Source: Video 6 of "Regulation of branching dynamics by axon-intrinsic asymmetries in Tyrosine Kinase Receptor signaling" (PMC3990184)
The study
The authors use the dorsal cluster neurons (DCNs) of the Drosophila brain, whose axons branch in the medulla of the optic lobe, to ask whether and how Epidermal Growth Factor Receptor (EGFR) signalling affects the development of axon branches.

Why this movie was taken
It is the EGFR-inhibited half of a pair with a control movie (Video 5). DCNs express a dominant-negative EGFR (EGFR-DN; which of the two versions used in the study is not stated). The pupal brain, about 40 h after puparium formation, was explanted, cultured and filmed by resonant-scanning confocal microscopy in a perfusion chamber. Single greyscale panel, shown as a z-stack projection; the bright signal is the labelled DCN axons and branches (probably membrane CD8-GFP driven by ato-Gal4, but the marker is not stated for this movie). One image every 5 min for 40 min; the file repeats or blends images, so file frames are not time points. No clock or scale bar is visible in the frames seen.

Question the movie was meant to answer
How do the branches of EGFR-DN axons behave over time, in extent and speed of any length changes and in differences between branches?

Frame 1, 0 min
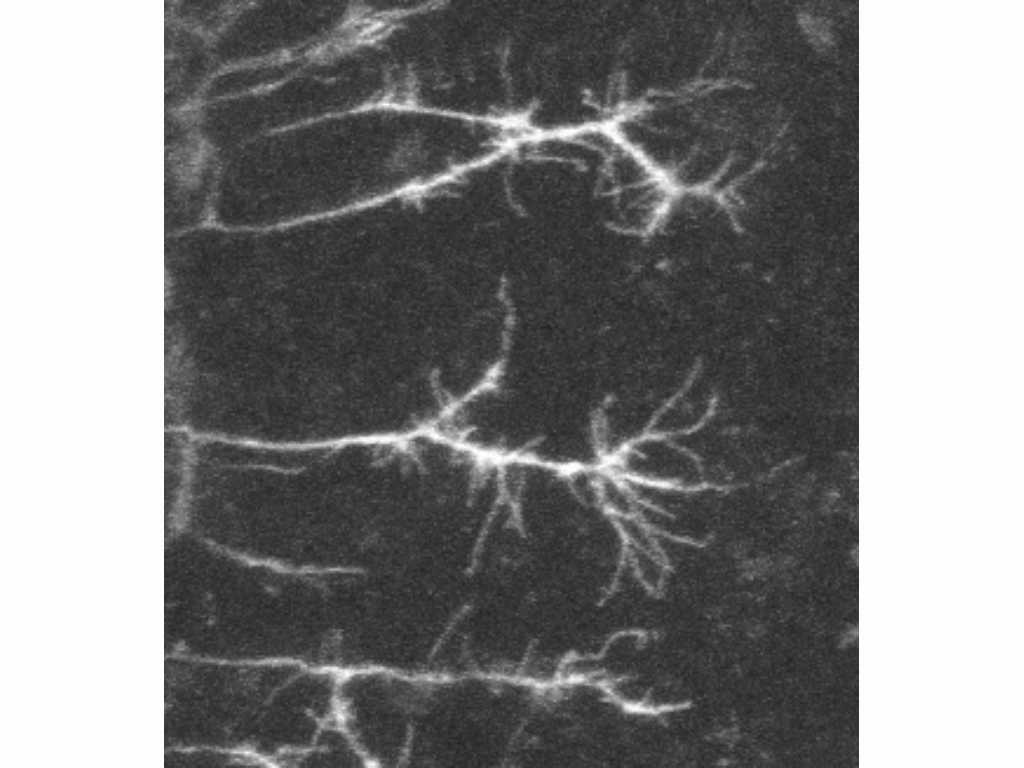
Dorsal cluster neurons send long axons into the medulla, where each axon adds side branches and a terminal arbor. In other work, most of these axons withdraw from the medulla to the lobula at 25–50 h after puparium formation, while the few that stay begin to branch [PMC3589824], so about 40 h falls within that choice. In developing axons generally, actin-rich protrusions explore by extending and retracting; most are lost, while those later invaded by microtubules can become stable branches [PMC4559444]. EGFR, a receptor tyrosine kinase, can signal to the actin cytoskeleton as well as to transcription. A dominant-negative receptor blocks signalling from the normal one, so this movie asks whether these neurons need EGFR for their branches to change length, and to do so differently from one another.

The EGFR-DN axons have already reached the medulla and branched, so inhibition has not abolished outgrowth or branch initiation. Several roughly parallel, strongly labelled shafts carry short, fine protrusions clustered at swellings and forks. The middle axon ends in a spray of thin branches, and it also sends one long side branch, thick as far as a swollen bend and thin beyond it, into the gap beside the upper axon. The step in calibre may separate an older segment from an exploratory end, or may simply mark where more membrane is held; neither can be told from one frame. These lengths and calibres are the baseline.

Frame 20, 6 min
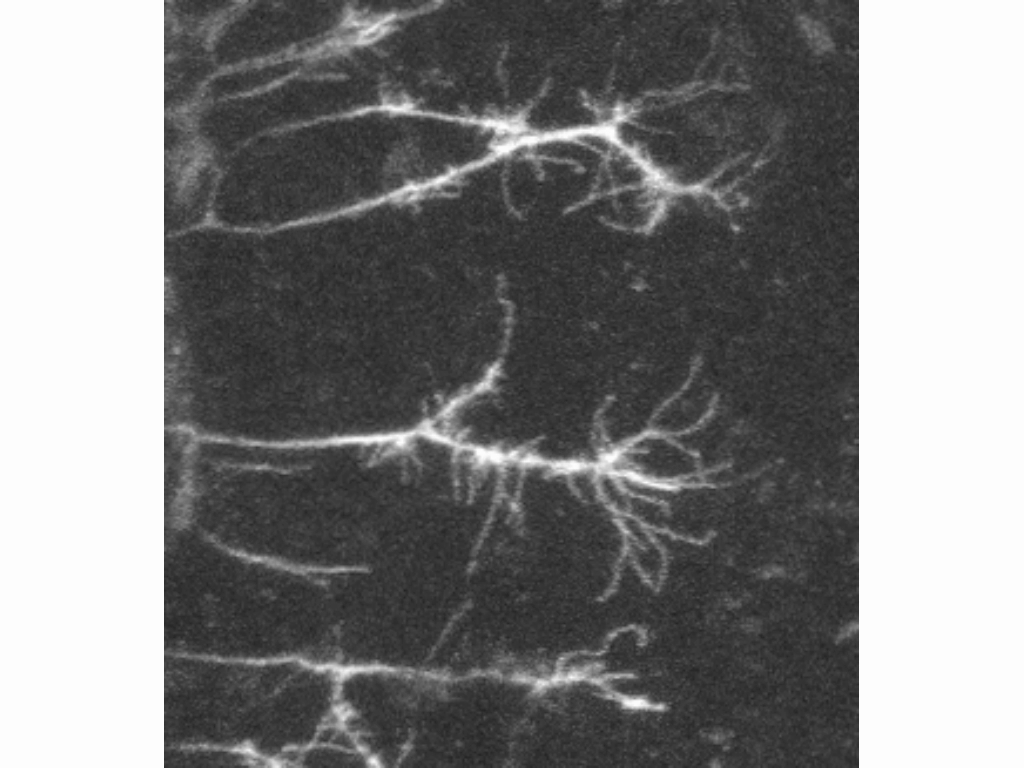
The EGFR-DN axons are still remodelling their finest protrusions, and one terminal branch makes a large, quick reversal, while most of the longer branches hold their length. The lower axon's bright terminal branch extends by 4 min, then by 6 min has lost more than it gained, a withdrawal of roughly a quarter of the middle axon's long side branch between neighbouring images. On the upper axon, a thin branch at the distal fork extends back toward the shaft, and another fine protrusion lengthens at the more proximal branch point. Meanwhile, protrusions along that axon's proximal arm shorten, and a small twig on the middle axon's long side branch thins and nearly disappears.

The long side branch and most of the middle axon's terminal spray barely change. Growth and loss within minutes fit actin assembly and disassembly in filopodium-like processes, while the steadier branches are probably held by microtubules or adhesion; neither is labelled. Some branches therefore still change length, and differ from their neighbours, with EGFR inhibited. Whether they do so less than normal needs the control. Tilting within the projected stack could mimic small changes, but hardly this reversal, because the curled branch beside it keeps its reach.

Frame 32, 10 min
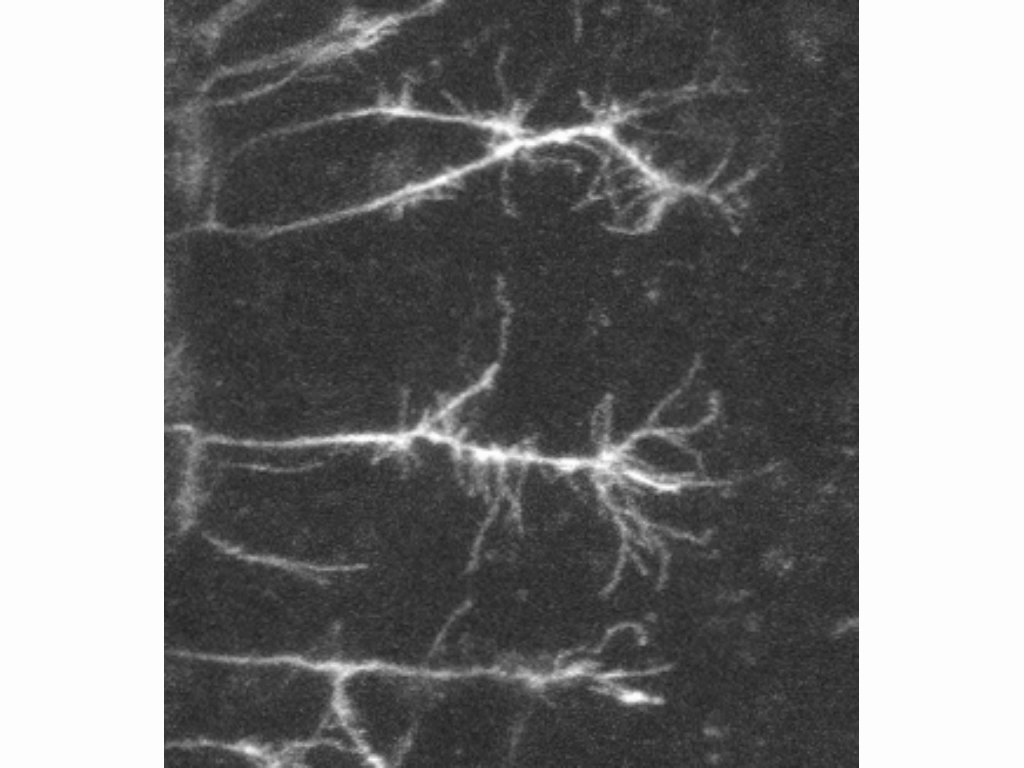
The EGFR-DN axons keep exchanging fine protrusions while their main branches stay in place. Near the middle axon's proximal fork, a new thin twig rises from the shaft, faint at first and then longer. Beside its terminal fork, a single short twig gains a close partner, by new growth or by splitting. In the same spray, two downward branches whose tips had met come apart as the inner one shortens, so that contact was not a lasting attachment.

The lower axon extends one slender terminal branch, while its brightly labelled neighbouring tip holds or recedes slightly. The upper axon sprouts protrusions on its upper proximal arm, and the straight fine branch at its distal fork, which had been extending, becomes fainter and less distinct, probably retracting or moving in depth.

The middle axon's long side branch keeps its reach. Branches on one axon thus still behave differently, suggesting local control of actin growth and loss that does not strictly require full EGFR activity, although residual signalling is possible.

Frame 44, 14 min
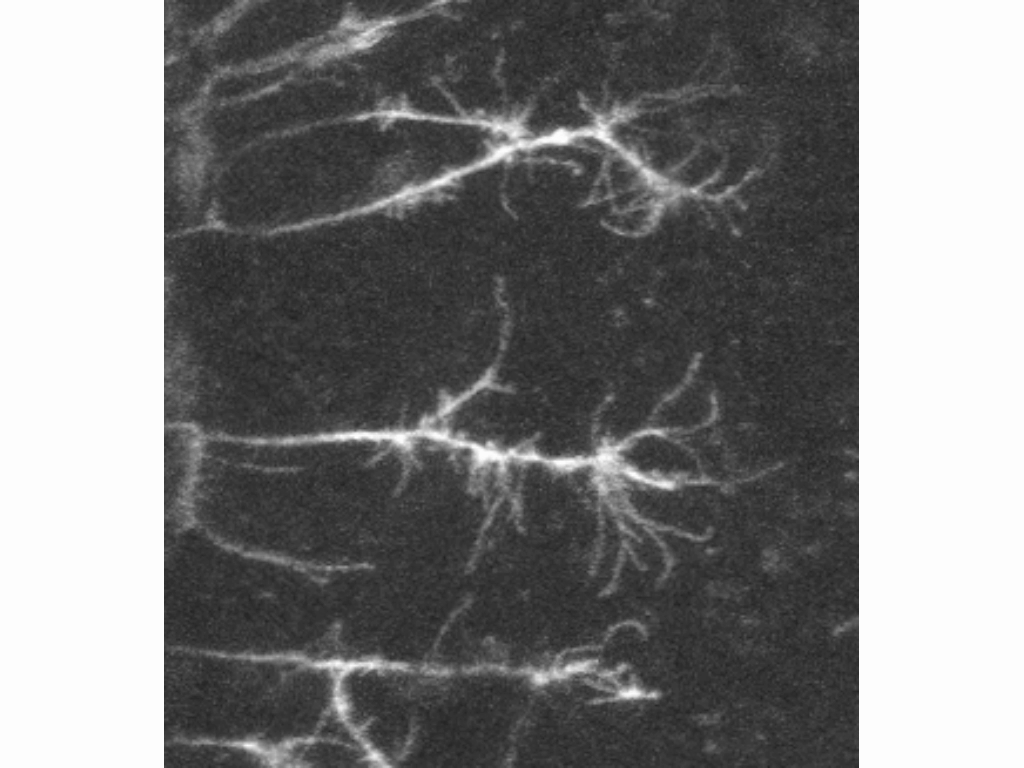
The EGFR-DN axons are turning over twigs that formed only minutes ago, so their new protrusions can be short-lived, but not all of their changes are at the tips. On the upper axon, the shaft between its two branch points gathers into a bright swelling, faint at 10 min and distinct by 14 min. It is probably a local build-up of membrane or cargo; the label cannot say which.

The lower axon withdraws the slender terminal branch it had just extended, leaving a short stub by 12 min, while its brightly labelled neighbouring tip stays and by the same time carries a fine backward-pointing process. On the middle axon, the paired twigs above the terminal fork become one, and the twig that had risen near the proximal fork shrinks as another grows from the opposite side of the shaft. A long, straight branch joins the downward terminal spray by 14 min, either newly extended or separated from a neighbour, and a short twig sprouts at the bend of the long side branch, whose reach is unchanged.

Loss beside gain on one axon suggests that local actin turnover persists under EGFR inhibition. Whether its speed or branch-to-branch variation is reduced still needs the control.

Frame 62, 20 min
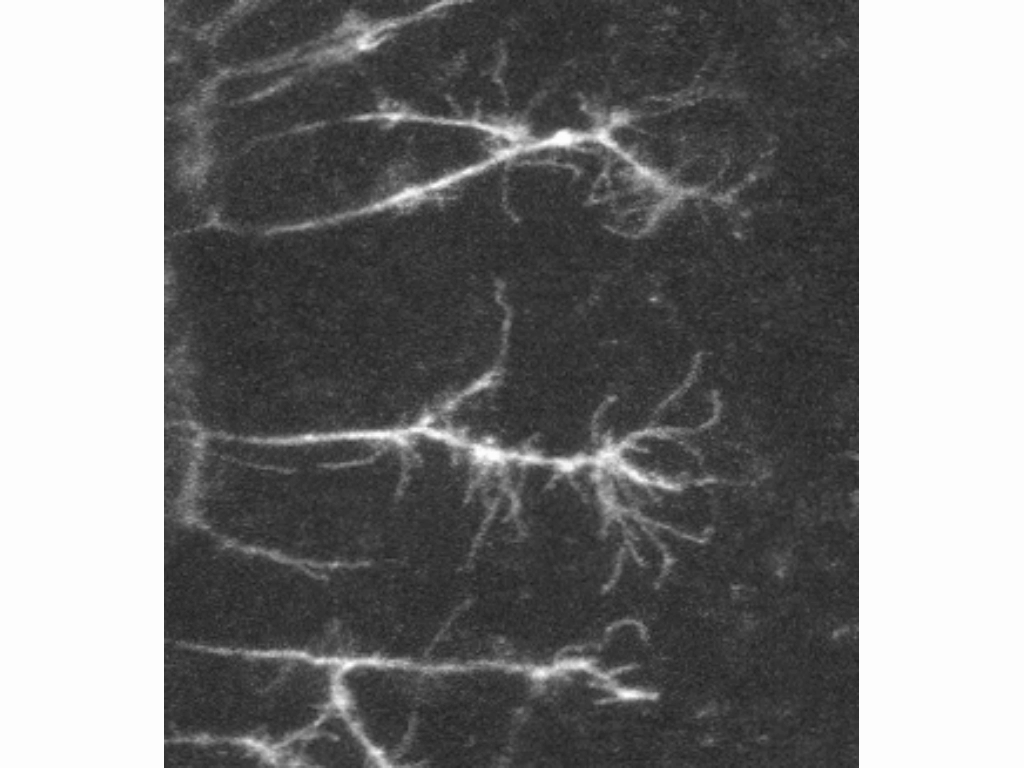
The EGFR-DN axons shorten or lose several of their newest twigs while one new process extends quickly, so their exploratory protrusions still behave individually. On the middle axon, the twig at the bend of the long side branch is gone by 16 min, while its parent branch keeps its reach. The straight branch that had just joined the downward terminal spray goes more gradually: by 16 min it has lost about a third of its length and has a second short process beside it, and by 18–20 min only a stub is left. Two neighbours of similar age are thus withdrawn at different speeds.

The forward-pointing terminal process fades and appears to shorten after 16 min, although it may partly leave the imaged depth. In contrast, a short protrusion at the proximal fork becomes a long, thin process running back beside the shaft by 20 min. The lower axon's curled terminal branch persists, but a fine link between it and the strand to the bright tip, seen at 18 min, is gone by 20 min. The upper axon's shaft swelling remains.

The new process was probably driven by actin assembly, while the lost twigs probably lacked microtubules or firm adhesion. EGFR inhibition thus does not freeze these branches, but whether it narrows their range of speeds remains open.

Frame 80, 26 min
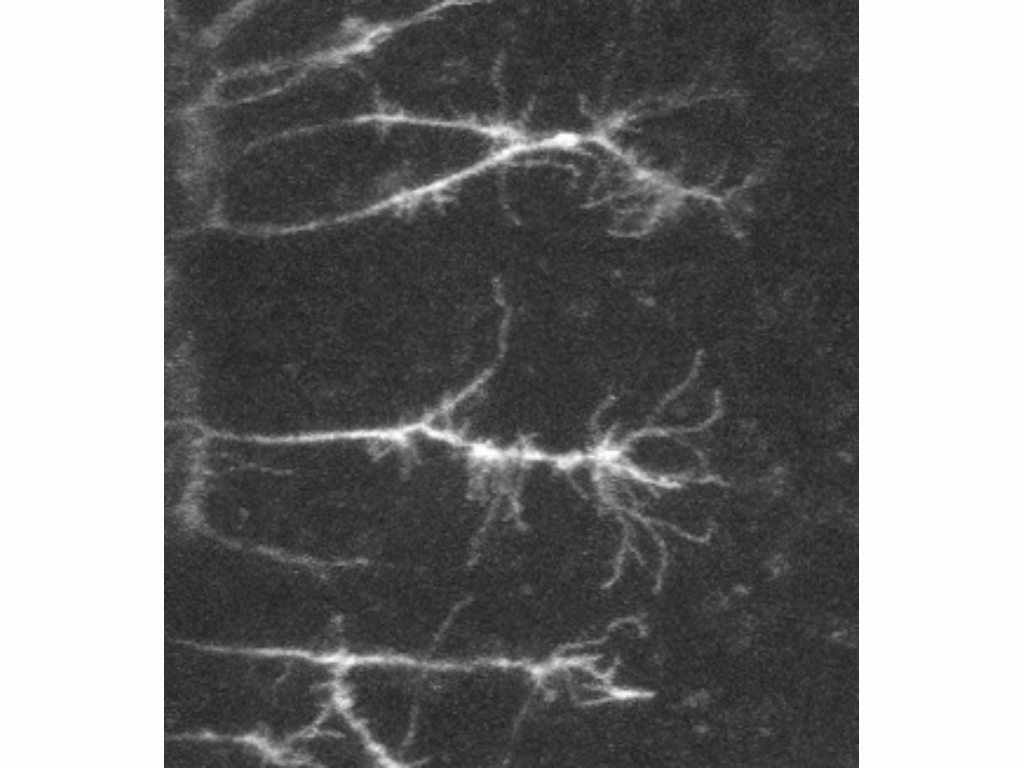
The EGFR-DN axons make and undo long extensions between neighbouring images, so reaching a long length does not by itself stabilize a branch. On the upper axon, the downward twig below the proximal branch point lengthens by roughly 70% at 24 min, its curved end continuing as a straight new segment, and is back to its former length by 26 min. This is most likely a brief probe; a change of depth is less likely, because the twigs beside it do not change. On the middle axon, the thin process running back beside the shaft from the proximal fork is gone by 22 min, leaving only short twigs. Both probably collapsed because actin was disassembled or pulled back before microtubules or adhesion could secure them.

The middle axon's long side branch keeps its reach but slims: the thick segment up to its bend loses its swelling, and its signal is down by about 40% from the start, while the main shaft and the thin outer part have changed little. Membrane has probably moved out of it, so constant length does not mean an unchanged branch. Small twigs stand at its base, on the outer side and in the angle with the shaft. The lower axon keeps its curled branch and bright tip.

Fast turnover beside steady reach shows that differences between branches persist with EGFR inhibited; whether that range is narrower than normal still needs the control.

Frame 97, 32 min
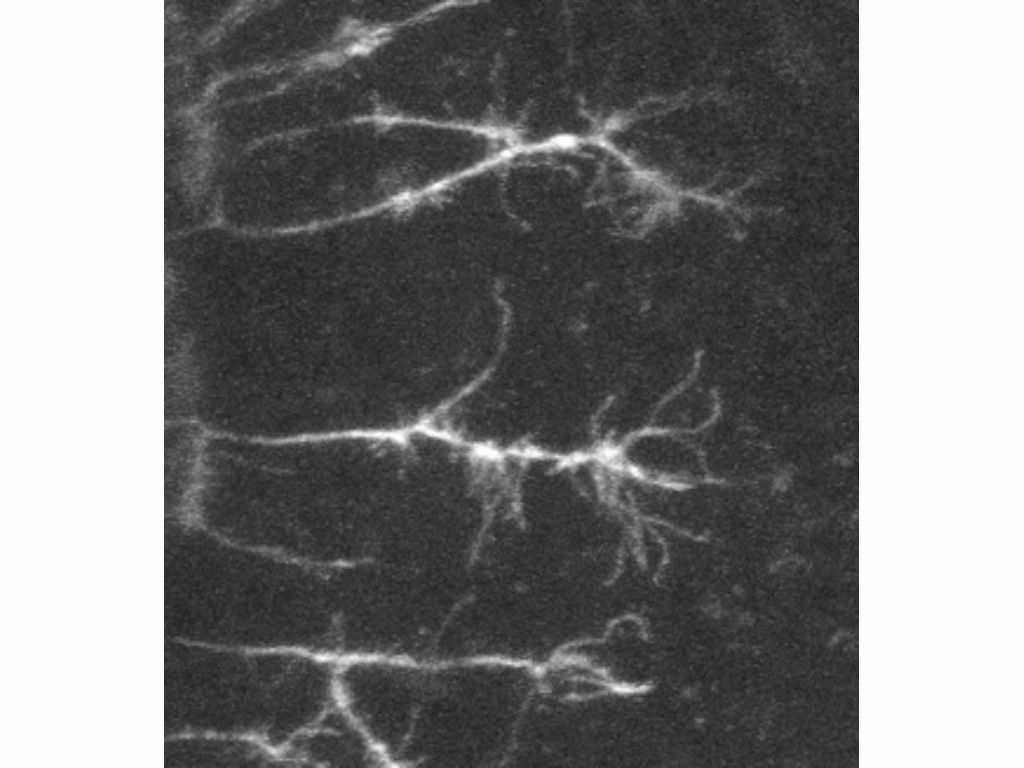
The EGFR-DN axons are withdrawing some short protrusions while extending others, so local remodelling continues late in the recording. On the middle axon, a stubby twig between the two downward terminal branches lengthens into a straight process by 31 min, while the tip of the branch beyond it pulls back slightly. The forward-pointing terminal process also reaches farther as a faint thread, partly reversing its earlier shortening or returning into the imaged depth.

The small twigs on the shaft before the proximal fork shrink over the same interval. Those on the outer side of the long side branch's base disappear, yet that branch keeps its reach. The lower axon's kinked, twiggy terminal region becomes smoother strands converging on its bright tip, probably through twig loss and tension or zippering between membranes.

Because gain and loss occur together, actin turnover probably remains under local control rather than stopping across the whole axon with EGFR inhibited.

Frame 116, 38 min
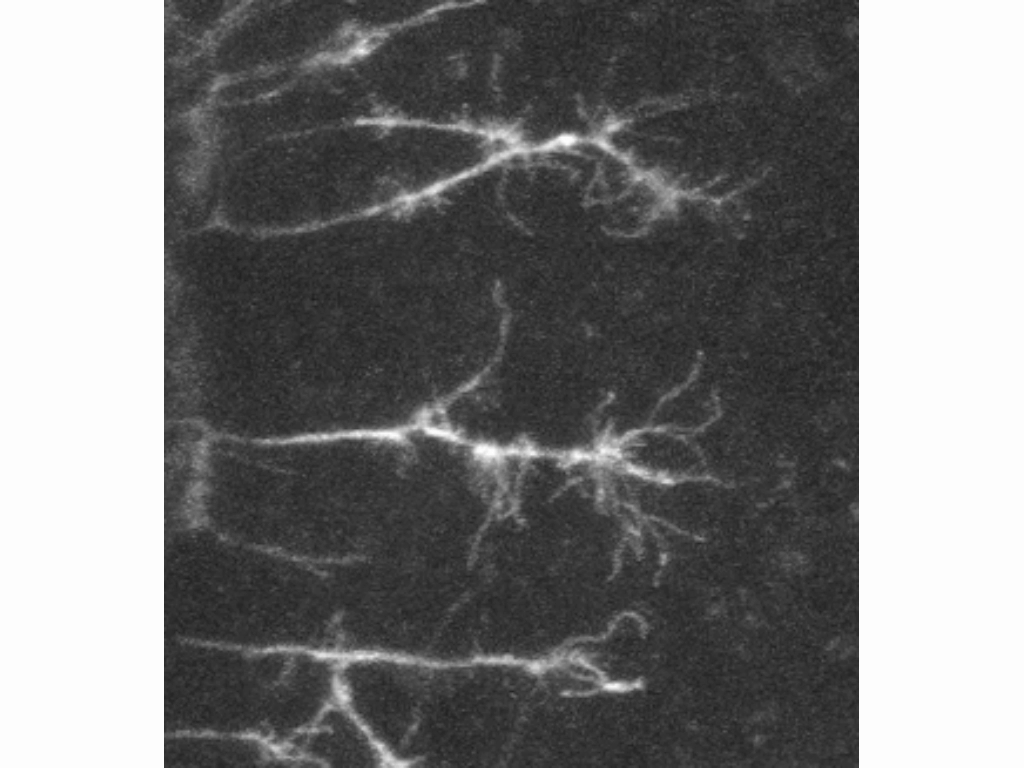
The EGFR-DN axons keep probing with short-lived protrusions to nearly the end of the recording, while their established branches stay put. The lower axon's bright tip sends out a thin process by 33 min, which bends upward by 35 min and is gone by 36 min, so actin at this tip can still assemble and collapse within minutes; the tip itself ends slightly farther back.

On the middle axon, twigs in the angle between the long side branch and the shaft enclose a small gap by 34 min that is still there at 38 min. Similar gaps have come and gone at this site since about 8 min, so it is probably a repeated contact or overlap of sister processes in projection. A backward-pointing twig before the terminal fork stands out at 35 min, is not visible at 36 min and is there again at 38 min, so it is either re-extended or moving in depth. A stub rises above the terminal fork from 36 min. Meanwhile, the straight process that grew between the downward branches shortens a little and the forward-pointing thread fades again.

The long side branch ends with its reach nearly unchanged from the start, though its inner segment stays slim. EGFR inhibition therefore leaves both fast and steady branches; only the control can show whether their range of speeds is reduced.

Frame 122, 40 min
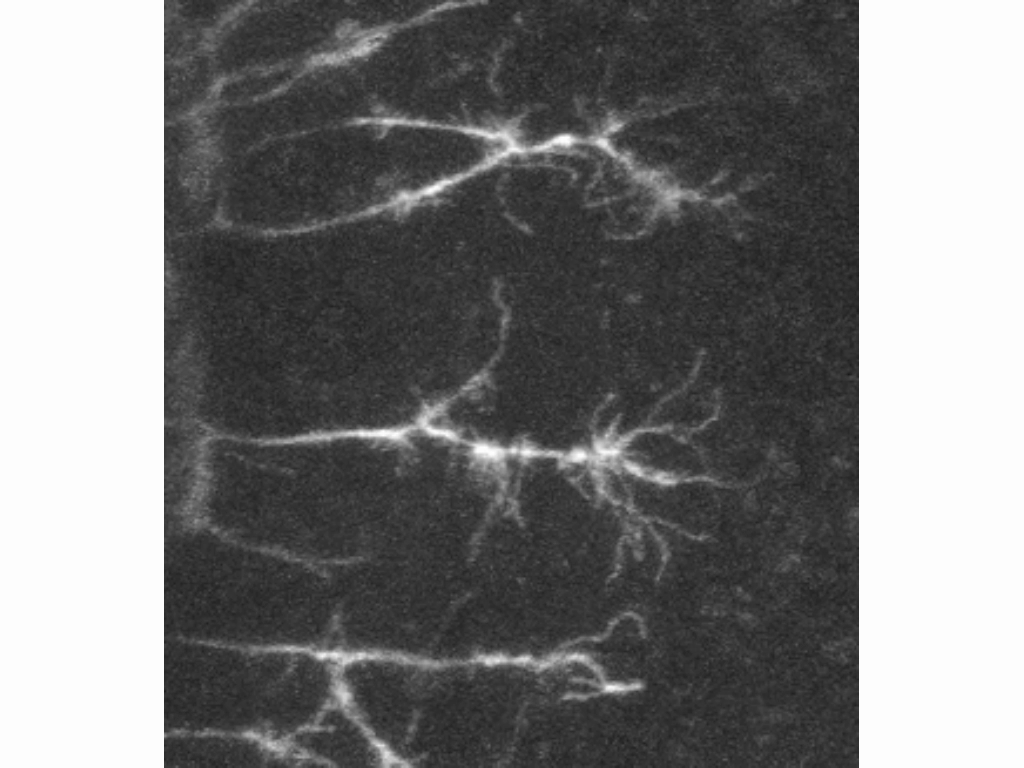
The EGFR-DN axons are still remodelling at the end of the recording, so their protrusions have not settled into a fixed arbor. On the middle axon, the gap at the base of the long side branch flattens as its outer rim fades, leaving short spikes at the fork. Whether it was membrane contact or overlap in projection, it was not a lasting link. The backward-pointing twig before the terminal fork has also largely gone, while the stub that had risen beside the upward twig above that fork lengthens into a clear second spike. Twigs at the bend of the long side branch, faint over the last few minutes, are now distinct, supporting this bend as a recurrent site of protrusion.

The forward-pointing thread reaches farther again, by regrowth or a return into the imaged depth. The lower axon's terminal strands now form one smoother curve into the bright tip, probably by zippering or twig loss, although backward-pointing prongs from that tip persist.

Over 40 min, brief twigs coexist with a long side branch of nearly constant reach. EGFR inhibition therefore does not abolish branch dynamics or differences; whether it narrows them requires measurement against the control.

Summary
DCN axons shape their medullar arbors by adding and removing fine protrusions, probably through actin assembly and collapse, while some branches become steadier, probably through microtubules or adhesion; none of these is labelled. With EGFR-DN expressed, the axons had already branched at 0 min and kept exchanging twigs to 40 min. The lower axon's bright terminal branch extended by 4 min and withdrew sharply by 6 min. That axon then extended a slender branch by 10 min and lost it by 12 min. On the middle axon, a twig at the side branch's bend, present at 14 min, was gone by 16 min, while a straight terminal process shortened over 16–20 min. A long backward process present at 20 min was gone by 22 min. On the upper axon, a twig lengthened by roughly 70% at 24 min and was back by 26 min. Meanwhile the long side branch and much of the terminal spray kept nearly constant reach. Slower changes ran along the framework: the upper shaft formed a lasting swelling from 10–14 min, and the side branch's inner segment slimmed. The arbor was therefore edited fastest at its finest processes, around a framework that kept its reach but not its calibre.

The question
The movie answers this partly. EGFR-DN branches still change length, and not all alike. Most longer branches barely change: the middle axon's side branch keeps its reach to within about 7%. Fine processes appear or vanish between neighbouring images. The lower axon's bright tip retracts, in one step by 6 min and then slowly, while its curled neighbour holds. In the control movie, an arbor's long forward and downward branches visibly extend and retract, some by about half their length, so the steady long branches here would fit reduced dynamics. However, the overall fraction of labelled area gained or lost between neighbouring images overlaps between the three axons of each movie (about 4–11% here, 6–12% in the control), so no general slowing of fine turnover was found. One movie of each genotype, without a scale bar, cannot settle it. The axons here also draw about 5% closer together in projection, by tilt or shrinkage. Absolute speeds are uncertain too: the file holds 20 different images, whereas one every 5 min for 40 min would give nine.

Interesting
First, the middle axon's side branch loses about half the signal of its inner segment without losing reach, while the upper axon's shaft gathers a swelling that lasts to the end as its flanks thin. Membrane or cargo may be redistributing along the axons, or culture stress may be causing beading. Confidence is moderate for the changes, low for cause; imaging membrane together with mitochondria or vesicles, in both genotypes, would test it.

Second, the bend of that side branch carries a twig at 14 min, loses it by 16 min, and carries twigs again, faint from about 34 min and clear at 40 min. It may be a lasting site of actin nucleation. Confidence is moderate, from one branch; dual imaging of membrane and an F-actin reporter, with bends scored across many axons, would test it.

Third, the lower axon's terminal strands merge into a smoother curve late, long after the tip's sharp retraction by 6 min but during its slow further recession. Tension or membrane zippering could link the slow recession to merging. Confidence is low, since projection can merge strands; faster, finer z-sampling and laser severing of one strand would test it.

